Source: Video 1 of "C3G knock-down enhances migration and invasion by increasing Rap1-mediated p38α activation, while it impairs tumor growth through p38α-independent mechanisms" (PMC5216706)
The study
The authors reduce or remove C3G, an activator of the small GTPases Rap1 and R-Ras, and the kinase p38α in mouse embryonic fibroblasts (MEFs) and human HCT116 colon carcinoma cells, and test migration, invasion and tumour growth.

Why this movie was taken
It is probably the wild-type reference for time-lapse wound healing assays. A confluent layer of immortalized MEFs is scratched in a straight line. In the paper's wound assays, cells are first treated with mitomycin C to inhibit growth, then kept without serum. Single panel, phase contrast, no fluorescent marker. 193 frames; a clock is printed at top right, starting at zero (its units are unclear), and a scale bar, apparently 250 µm, at bottom left.

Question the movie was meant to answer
How do the cells at the wound borders behave over time, individually and relative to their neighbours, and what happens to the gap?

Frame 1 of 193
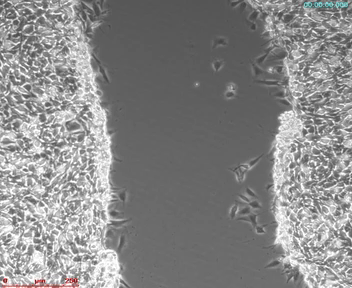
A confluent layer of fibroblasts has been cut in two, and the cells along both borders now have open substrate on one side and crowded neighbours on the other. Fibroblasts are mesenchymal: they crawl by actin-driven protrusion at the front, integrin adhesion to the substrate and actomyosin contraction that brings up the rear, with only loose, changeable contacts between cells. In other fibroblast cultures, contact inhibition of locomotion steers protrusions away from neighbours and into free space (PMC2927909). C3G, through Rap1, regulates integrin and cell-cell adhesion, and p38α also influences migration, so this probable wild-type film would set the reference for both. If mitomycin C and serum withdrawal were used here, closure should depend mainly on movement rather than division.

The gap is still open, roughly 520–620 µm from sheet to sheet. Both sheets are densely packed, and most of both margins, except the upper right, form a phase-bright rim, probably where the scratch pushed cells up or the cut sheet retracted and piled up. Migration may already be starting: spindle-shaped cells and thin processes extend from the rim into the gap. Small groups of flattened, attached cells lie ahead of the right-hand sheet; they could be scratch survivors or early emigrants, and one frame cannot tell which.

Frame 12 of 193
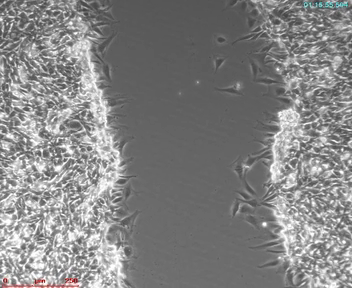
The border fibroblasts have switched from sitting in a sheet to crawling out of it. Along nearly the whole left margin and most of the right, tapered cells now point into the gap, some with broad, fan-like fronts, consistent with actin-driven protrusion and new adhesions on open substrate. They emerge side by side but keep separate tips, so the front is a fringe of individuals. The piled rim is thinning and breaking up, notably at the lower left, probably as its cells spread out; midway down the left border the edge of the sheet itself has bulged forward by about 20 µm. The gap has narrowed only slightly.

The outlying cells have barely advanced, which favours scratch survivors over early emigrants. One rounded survivor has spread into a spindle, while sheet cells have reached the nearest groups and linked them to the border. One cell there has rounded into a small bright body, perhaps dying.

The clock ran at 15 minutes per frame, then almost stopped while cells kept moving. The paper's three companion films have the same number of frames and keep to 15 minutes throughout, so about 2.75 hours have probably passed.

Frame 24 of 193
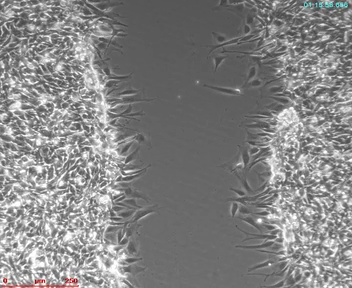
The border fibroblasts are now in sustained outward migration, and both sheets are sending out cells. Along the left margin, short processes have become full-length spindles, side by side and nearly perpendicular to the wound. Their tips have advanced about 50–85 µm, or roughly 15–30 µm/h if 15-minute spacing holds. That axis probably reflects neighbours blocking sideways protrusion while the free side stays open. Each tip still moves at its own pace: one cell midway down the left border slid out quickly, then kept a broad front facing the gap.

Many spindles keep their rears in the margin, so part of the advance is elongation as well as movement of whole cells. The piled rim has broken up along the middle of the left border, probably as its cells feed into the fringe, but a dense clump persists on the right.

The isolated survivors have gained little ground: one stretched into a long spindle, another barely moved. Near the top right, border cells have caught up with them, consistent with crowding giving direction to migration.

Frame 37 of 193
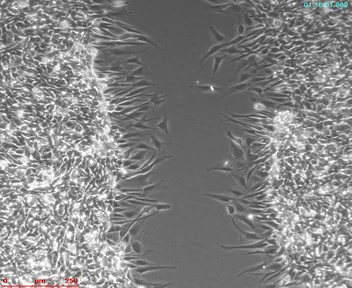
The border fibroblasts are now moving out as whole cells. Cell bodies, not just tips, lie well ahead of the nearly stationary left rim, so the fringe is several cells deep. Tips on both sides advanced roughly 50–75 µm, similar to the earlier pace, and the tip-to-tip gap is below 200 µm in places. One left-hand cell, probably the earlier broad-fronted leader, has separated and spread sideways, showing how loose the contacts are.

The spindle-shaped survivor near the upper right border crept forward at about 13 µm/h until a border cell reached its rear, then pulled that rear forward about 40 µm within 45 minutes. This fits contact inhibition steering it away, but it is already extending a thin process back toward the border cell, so a spontaneous retraction is possible.

A left-hand front cell, lower down, rounded up brightly, became a doublet 15 minutes later and then two spread cells. This is very probably a division with both daughters resolved, and the front daughter has gone on migrating and now leads the fringe there. Other cells also rounded briefly at both borders. Growth is therefore probably not fully blocked here, which weakens the assumption that closure depends on movement alone.

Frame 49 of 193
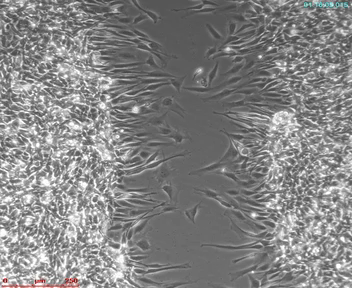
The two fronts have begun to meet, because border fibroblasts keep crawling outward while cells behind them stream into the fringe. Most tips on both sides gained about 50–70 µm, so the pace is holding over the estimated 3 hours. In the upper part, a left-hand leader has come up to the spindle-shaped survivor, which the right-hand fringe has absorbed. That leader is now broad and triangular rather than stretched across the gap, possibly an early contact response. Elsewhere the foremost tips remain roughly 50–130 µm apart, and the typical open width between the fronts is still about 180 µm, so closure is starting as point contacts between individuals.

Lower down, a left-hand leader pulled free of the cells behind it and spread alone in open space, again showing how loose the contacts are. It is the front daughter of the earlier division, so a newborn cell can lead within hours. The upper left rim has dissolved into long spindles, probably feeding the fringe.

A right-hand front cell rounded brightly for roughly an hour, became a doublet and then flattened, so it very probably divided. Another rounded near the upper contact; its fate is unclear, as division or death.

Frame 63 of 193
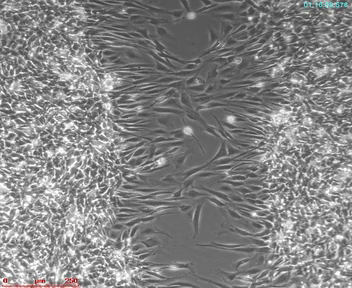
The fibroblasts have turned point contacts into continuous bridges, splitting the gap into separate pockets. In the upper-middle wound, fringes from both sides now abut and intermingle. Below that, a right-hand leader stretched into a long curved spindle and reached the left-hand cells, after which neighbours filled in around it. At these meeting points several cells lie oblique or parallel to the wound instead of across it, consistent with contact inhibition redirecting protrusion once the free side is blocked. The lone lower leader turned along the wound too, as its upper end came up to the right-hand cells and a left-hand neighbour touched its flank, leaving only its lower end free. Its turn began shortly before contact was visible, so contact may not be the whole cause. Closure lags around it: a long right-hand spindle hardly advanced.

Several fringe cells rounded, including a mid-gap spindle that left a thin process behind. Earlier rounded cells flattened again within about an hour, some after forming a bright doublet, and left paired bodies. This strengthens the case for division, so proliferation probably supplies some cells. The bright cell at the upper contact re-spread as a pair of narrow bodies, which fits division better than death.

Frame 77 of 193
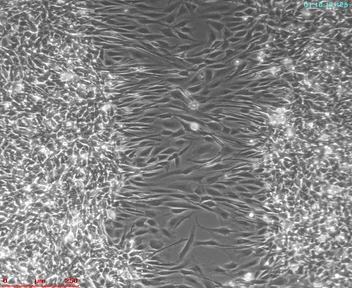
The fibroblasts have closed most of the wound, about 19 hours in at a constant cadence. Cells from both sides filled the upper pocket almost completely and flattened across the middle one, while a large opening persists below. The strip is covered by well-spread cells and remains much sparser than the nearly fixed sheets behind it, so covering the gap comes well before restoring density.

The lone lower leader was not stalled: it moved roughly 80 µm along the wound, as fast as the border tips had advanced. Its free end met the long right-hand spindle, whose tip then stayed put while its body moved up behind, consistent with contact inhibition. The leader itself slid on past the contact, so only one partner was stopped. A left-hand process has now reached the leader, and cells along the bottom are nearly bridging.

The rounded mid-gap spindle became a doublet and within about half an hour gave way to two elongated cells, very probably a division. Two cells beside the middle pocket rounded one after the other and re-flattened, and two more are round now. Closure therefore probably combines migration with some proliferation. One bright cell in the right-hand fringe became two-lobed, then a single compact body, before it dimmed; division or death would fit.

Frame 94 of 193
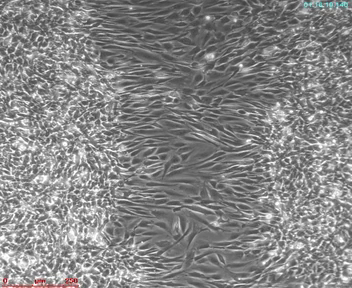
The fibroblasts have moved from crossing the wound to filling it in. About 4 hours on at a constant cadence, the top pocket is covered, cells from the bottom have joined across, and the large lower opening is reduced to small gaps around the former lone leader, which now touches neighbours on both sides. The upper strip also holds more, narrower spindles, mostly still lying across the wound, probably because crowded neighbours keep each other aligned. The sheets behind look unchanged and remain denser.

Division probably continues. Of the two cells that were round earlier, one split into a bright doublet within 15 minutes, and both had re-spread within about an hour; another rounded near them before paired spindles appeared there. At the upper edge of the lower opening, a cell rounded brightly and stayed a doublet for roughly an hour before one half stretched out beside a flat cell that was already there; its partner is hard to follow. Full mitomycin C arrest therefore looks unlikely here, and late filling probably combines migration from the fringe with local proliferation, in shares this film cannot separate.

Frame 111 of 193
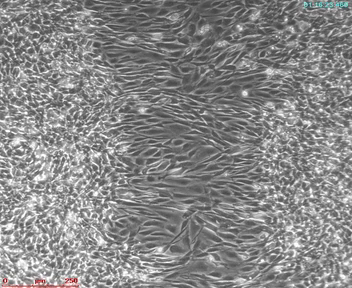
The fibroblasts have essentially closed the wound, about 27 hours in at a constant cadence, and now pack into the covered strip. Cells have spread into the lower opening from both sides and from below, leaving at most small gaps. The former lone leader and its crossing partners now lie as narrow oblique spindles wedged between neighbours. With free space gone, contact inhibition probably leaves little room for directed advance, so cells mostly rearrange in place. Most still lie across the wound, with oblique cells along the meeting line, as if the axis set during migration persists.

Rounded cells keep appearing throughout the strip. Just above the wedge, one rounded, became two adjoining bodies and flattened, all within about 45 minutes. Another in the middle rounded brightly and re-flattened within roughly an hour; others did so above and below it, and several are bright in the upper right now. This fits continuing division, though daughters are rarely resolved here and some may be dying. Both sheets keep the same phase brightness and remain denser than the strip.

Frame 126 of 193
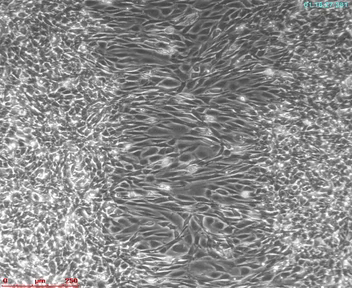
The fibroblasts are now packing a closed strip rather than advancing, about 31 hours in at a constant cadence. No clear opening remains around the former lone leader. The narrow spindles there still form their wedge, but shorter cells now crowd between and beside them. Most cells elsewhere keep their axis across the wound, so alignment outlasts the free space that probably set it.

Some of this filling is probably local division. Low in the strip, a bright doublet appeared and was gone within about 45 minutes, as expected of late mitosis. Beside the wedge, cells rounded briefly before several small bodies appeared there, though their lineage is unresolved.

Not every bright cell fits division. A small one in the upper right stayed compact for almost 4 hours, suggesting a dead or loosely attached cell; another, lower right, stayed bright for nearly 2 hours, its fate unclear.

A few very broad, flat cells persist among the spindles, so density is recovering unevenly and remains below that of the sheets.

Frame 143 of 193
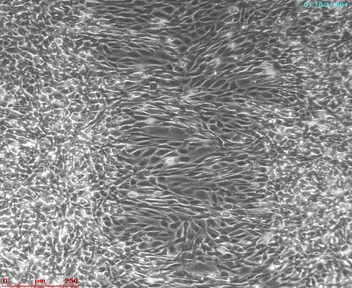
The fibroblasts are still raising density in the closed strip, about 35 hours in at a constant cadence. Around the former lone leader, the wedge of long spindles has broken into shorter, closely fitted cells, many upright or oblique while their neighbours stay across the wound. Crowding probably forces them to shorten and rearrange, with division contributing.

The best sign of division is at mid-height, where two neighbouring cells each rounded, became a bright doublet and flattened again within about an hour. In the broad flat area above the wedge, a bright rounded body also appeared briefly, and smaller polygonal cells later occupied the place; division fits, but neighbours squeezing in could do the same. A few large flat cells persist elsewhere, one still near the bottom.

The compact bright cell in the upper right faded away after another 2 hours or more, and the lower-right one within about 2; such long rounding fits death or detachment better than ordinary mitosis, though neither was resolved. One mid-strip spot stayed bright almost throughout, so it is also poor evidence for division. Fewer cells look rounded now, possibly early contact inhibition of proliferation, but numbers are small.

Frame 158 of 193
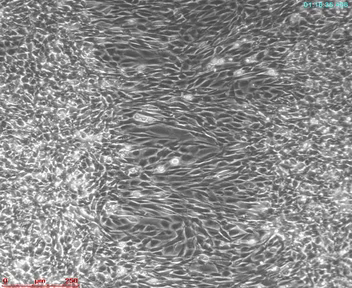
The fibroblasts keep packing into the closed strip, about 39 hours in at a constant cadence, mostly without changing its layout. The flat area below mid-strip now holds close-set spindles, and more small polygonal cells occupy the lower left of the strip. The large flat cell near the bottom exposes less area, probably squeezed or overlapped by neighbours, while the broad one at mid-height persists. Most cells still lie across the wound, and the strip remains sparser than the sheets.

Rounded cells are more numerous again, so the drop I read as possible contact inhibition of proliferation did not last. Some, near mid-height, were bright for less than about an hour, one as a doublet, as in mitosis. A group in the upper right has stayed bright for roughly 2 hours, and two mid-strip sites for nearly 4, both of which were already bright through the previous interval. These are better explained by cells dying, loosening or riding over a crowded layer. Serum withdrawal, if used, could contribute.

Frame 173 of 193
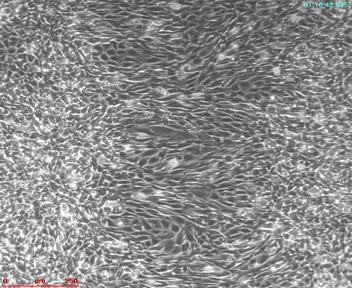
The fibroblasts keep packing the closed strip, about 43 hours in at a constant cadence, by tightening around the last spread cells. The broad flat cell at mid-height has lost much of its exposed area as spindles closed in along its edges, either compressing it or overlapping it. In the upper left of the strip, small polygonal cells now sit closely fitted beside another flat patch. The axis across the wound persists, and the strip remains sparser than the sheets.

Rounding cells again follow different courses. Just below the flat cell, one lost its brightness within about 45 minutes, and another appeared and was gone within about an hour; a third, farther down, formed a clear doublet that flattened within half an hour. All fit mitosis. Their neighbour is the mid-strip spot that has now been bright for about 10 hours: it became angular but did not spread, which points to loose attachment, a cell lying over the layer, or death rather than division. The bright group in the upper right has thinned, but several compact cells there remain bright.

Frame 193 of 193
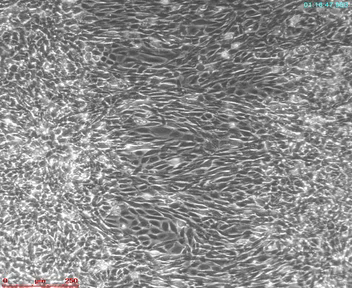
The fibroblasts end the film, about 48 hours in at a constant cadence, as a closed layer still gaining density mostly by local rearrangement. The flat cell near the bottom is no longer distinguishable among spindles, while the one at mid-height persists as a narrower patch. In the lower-left polygonal patch, two cells beside a flat neighbour rounded brightly and lost that brightness within about an hour; closely fitted small cells now occupy the area. Mitosis fits, though daughters are unresolved.

The angular bright cell below the mid-height flat cell is still bright at the end, only slightly dimmer, after about 15 hours in one place; mitosis cannot explain that, and loose attachment, lying over the layer or death fits better. Two or three upper-right cells also stayed compact to the end.

Most cells still lie across the wound, and the strip remains sparser than the sheets. Individual migration closed the gap; restoring tissue density is slower and unfinished.

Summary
Fibroblasts closed this wound by crawling out individually, guided by open substrate ahead and crowded neighbours behind; actin protrusion, integrin adhesion and contractility are the known machinery, not seen here. Times assume 15-minute frames: this film's clock nearly stops, but three companion films of equal length run at 15 minutes per frame to 48 hours. The gap began about 520–620 µm wide. By about 3 hours border cells pointed outward, and by 6–9 hours they formed deep fringes of spindles whose tips advanced roughly 15–30 µm/h, while the original margins bulged forward by only about 20 µm at most. Fronts first met near 12 hours, as point contacts that became bridges by about 15.5 hours and split the gap into pockets. Most of it was covered by 19 hours and essentially all by 27. Some cells turned oblique at the meeting points, consistent with contact inhibition of locomotion. Cells divided within the advancing fringe too. Until 48 hours the strip gained density by infilling, rearrangement and probably division, yet stayed sparser than the sheets.

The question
The movie answers this clearly for visible behaviour. Border cells polarize into the gap, keep separate tips and advance side by side with loose, changeable contacts; some leaders break free (frames 12–49). Opposing fringes meet, intermingle and close the gap unevenly, with the lower part last (frames 49–111). Cells then pack the closed strip (frames 126–193). It answers mechanism only partly: contact inhibition is inferred, and the shares of migration and division cannot be separated without tracking every cell. It says little about C3G or p38α, because genotypes rest on file order and there is one film each. For comparison, the film listed as C3G knock-down covered a wider gap in a similar 19 hours, while the one listed as lacking both proteins still had open areas then and needed most of 48 hours.

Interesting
1. Several cells rounded for about an hour or less, became doublets and spread as two cells, most clearly at the left front (frames 33–37) and in mid-gap (frames 62–66). The first division's front daughter then became the lone leader that pulled ahead. Division despite the planned mitomycin C could mean it was omitted or incomplete. I am confident of these divisions, but not of their share in closure; other bright cells, including one that stayed so for about 15 hours, probably died or loosened. Test with a histone reporter, EdU and a death dye, with and without mitomycin C.

2. Isolated cells in the gap behaved differently from one another. One barely moved and another drifted only about 4 µm/h in the first 12 hours, even after the fringe arrived, whereas the one that became a spindle advanced its front at about 13 µm/h before any neighbour touched it. Neighbours are therefore not needed for movement, and scratch damage could explain the slow ones. Confidence is low, from few cells. Test by tracking undamaged cells seeded alone or beside a sheet in a barrier-made gap.

3. Most strip cells still lay across the wound about 20 hours after closure. This is not inevitable: in the film listed as C3G knock-down, the closed strip lost that axis. Migration may leave a lasting axis through neighbour packing or deposited matrix, although cells of the right-hand sheet also lay partly along it. The persistence is clear; the cause is a guess. Test by staining fibronectin and actin, then reseeding fibroblasts on the decellularized strip.

